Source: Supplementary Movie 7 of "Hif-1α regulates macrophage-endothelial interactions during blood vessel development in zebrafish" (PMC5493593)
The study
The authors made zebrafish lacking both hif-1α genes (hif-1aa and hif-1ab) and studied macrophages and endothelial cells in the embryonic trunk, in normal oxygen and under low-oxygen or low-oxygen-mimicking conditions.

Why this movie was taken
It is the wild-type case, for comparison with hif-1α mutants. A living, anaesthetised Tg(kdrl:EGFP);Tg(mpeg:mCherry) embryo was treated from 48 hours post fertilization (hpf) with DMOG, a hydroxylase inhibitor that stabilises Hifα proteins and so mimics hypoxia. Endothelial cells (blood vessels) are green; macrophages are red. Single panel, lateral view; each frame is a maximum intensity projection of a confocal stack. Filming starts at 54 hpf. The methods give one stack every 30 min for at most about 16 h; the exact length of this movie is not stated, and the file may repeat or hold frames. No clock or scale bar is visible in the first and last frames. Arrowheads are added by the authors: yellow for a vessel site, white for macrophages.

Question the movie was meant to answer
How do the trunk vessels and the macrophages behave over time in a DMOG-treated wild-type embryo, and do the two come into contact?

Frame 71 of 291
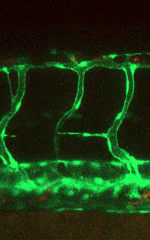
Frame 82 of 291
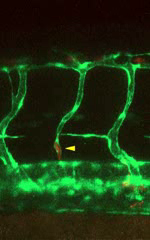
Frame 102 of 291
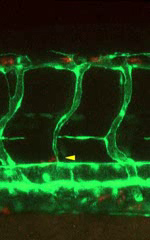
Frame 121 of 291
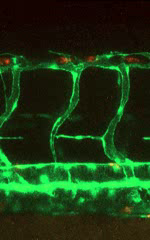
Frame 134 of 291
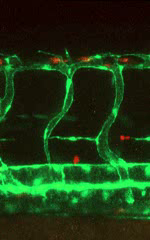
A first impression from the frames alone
Both ISV failures coincide with a change in the sprout's attachment, and the second stops at the sprout contact. Seen: the first loss (66–71) falls in the same imaging step in which the sprout tip reaches or overlaps the ISV wall. The sprout then breaks free and its cell contracts to a spindle (212). One step later the sprout spans the somite again while the same ISV stretch is lost (222). The surviving dorsal half then ends at the sprout, and the two appear continuous from about frame 247. Inference: this may be re-rooting, in which the dorsal half exchanges its aortic inlet for a lateral link to the neighbouring ISV, or mechanical or flow coupling in which a new or recoiling link destabilises the lower segment. The notes treat the failures and the sprout as mostly separate events. The order within each 30 min step is unknown, and two coincidences could be chance.

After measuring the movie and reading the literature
Only one of two vessel failures matches sprout
In one drug-treated zebrafish embryo a single trunk vessel lost its lower part twice, and only one of the two losses came in the same half-hour step as a change in the side sprout touching it, so the movie does not show that the sprout causes the losses.

One trunk vessel in one DMOG-treated embryo fails twice below a thin sprout that crosses the somite. The reader proposed that both failures coincide with a change in the sprout's attachment. One of the two does. Whether the sprout causes either cannot be tested with these files: there is no ablation, flow or faster imaging, and a projection cannot separate contact from overlap.

The failures are real. The file has 29 unique stacks. Green signal in the lower vessel falls from 249 to 56 between steps 5 and 6, and from 117 to 27 between steps 21 and 22, while the neighbouring vessel does not show this drop. Landmarks correlate normally, though drift is largest at the second loss.

At the first loss the timing differs from the claim. A 6-7 pixel gap in steps 1-2 closes by step 3, three steps before the vessel dims, and the dimming extends above the sprout. Against my reading, the link is weak in steps 3-5, and at step 6 the sprout reaches about six pixels further, onto the collapsed thread; firmer attachment then is possible. Of 18 intervals that begin in apparent contact from step 3 on, one contains a loss.

At the second loss the coincidence holds. At step 21 the sprout cell is about 1.6 times thicker and thins at both ends while the vessel remains. At step 22 the sprout spans again and the vessel is gone. This may be division; daughters were not shown. One match in two, with four contact changes in 28 intervals, has p=0.27, too few events to prove or exclude coupling.

Re-rooting fits poorly: the stub ends at the sprout for about two steps, then grows past it, with a small dip at step 25, to about six pixels from the aortic roof; it has not rejoined by the end.

Comparisons are limited. One mutant vessel retracts without a sprout, and one bridge joins intact vessels, but in a hypoxic mutant a line ends near a regressed vessel. None of three other movies contains a comparable sprout.

The source paper reports the second event as a rupture with macrophages and leaves the sprout uncommented in what I read; Figs 1, 3, 5, 6, 8, 9 and the images of Supplementary Figs 1-9 were not opened. The nearest paper, PMC6737902, describes collapse, reconnection and detachment of such vessels even without secondary sprouts.

My inference is root instability beside a mostly independent sprout. What remains new is a single rounding-then-loss sequence.

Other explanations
1. Re-rooting onto the lateral link. For: ISV ends at the sprout in steps 22-23 and looks continuous with it. Against: it passes the sprout by step 24 and comes within about 6 px of the roof; no lumen seen in the link. Flow not imaged. About 5%.

2. Mechanical or flow coupling. For: rounding at step 21 and loss at step 22 are adjacent; possible further reach of the sprout at step 6. Against: ISV intact at step 21 when the sprout is already thinned; apparent contact three steps before loss 1; 1 of 2, p=0.27. About 12% for loss 2 alone, 4% for both.

3. Reverse coupling: ISV collapse changes the sprout. For: the greater reach at step 6 could follow collapse. Against: at loss 2 the sprout changes first (step 21). About 8%.

4. Arterial-to-venous remodelling. For: known programme; a green strand crosses the aorta near the foot in steps 9-14. Against: it lies about 15 px away and fades; no venous link seen. About 15%, overlapping the main reading.

5. Artefact (focus, drift, splice). Against: neighbour ISV, sprout and landmarks hold at both losses. For: largest drift at step 21-22. Under 3%.

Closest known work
Nearest opened: PMC6737902. Same: ISV thin connection, lumen collapse and reconnection, and full detachment from the aorta, including with no secondary sprouts; sprouts attach to and detach from ISVs. Different: no DMOG, no macrophage focus, and the sprouts come from the cardinal vein. What is left as new: only one instance, in one ISV, of a lateral sprout cell rounding one step before ISV loss.

PMC3795766 (opened): in the eye a new sprout joins a perfused vessel, flow is rerouted and part of the old vessel prunes. Same idea as the reader's coupling; different because flow was shown there, while here no lumen is seen in the link and the stub regrows.

PMC9042226 (opened): lymphatic cells at the horizontal myoseptum move along arterial ISVs; no ISV failure in the passages read.

PMC4401640 and PMC4401649 (listing only): general pruning mechanisms. PMC5493593 (source, opened).

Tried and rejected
- Missing time at step 21-22, prompted by the 0.5 h and 6 h labels: correlation 0.95/0.93, like other intervals, so a label slip is more likely, but the 7.7 px drift is the largest and a modest gap is not excluded.
- Focus or bleaching: neighbour ISV and sprout do not show the drop.
- Daughter count after step 21: inconclusive because of arrowhead masking and resolution.
- Stub-length threshold: misses partial collapse in steps 7-8, so used only for steps 22-28.
- Other lateral sprouts at the left and right edges of this movie: seen, but their contacts were not measured.
- Search for parachordal division with ISV detachment: nothing relevant.

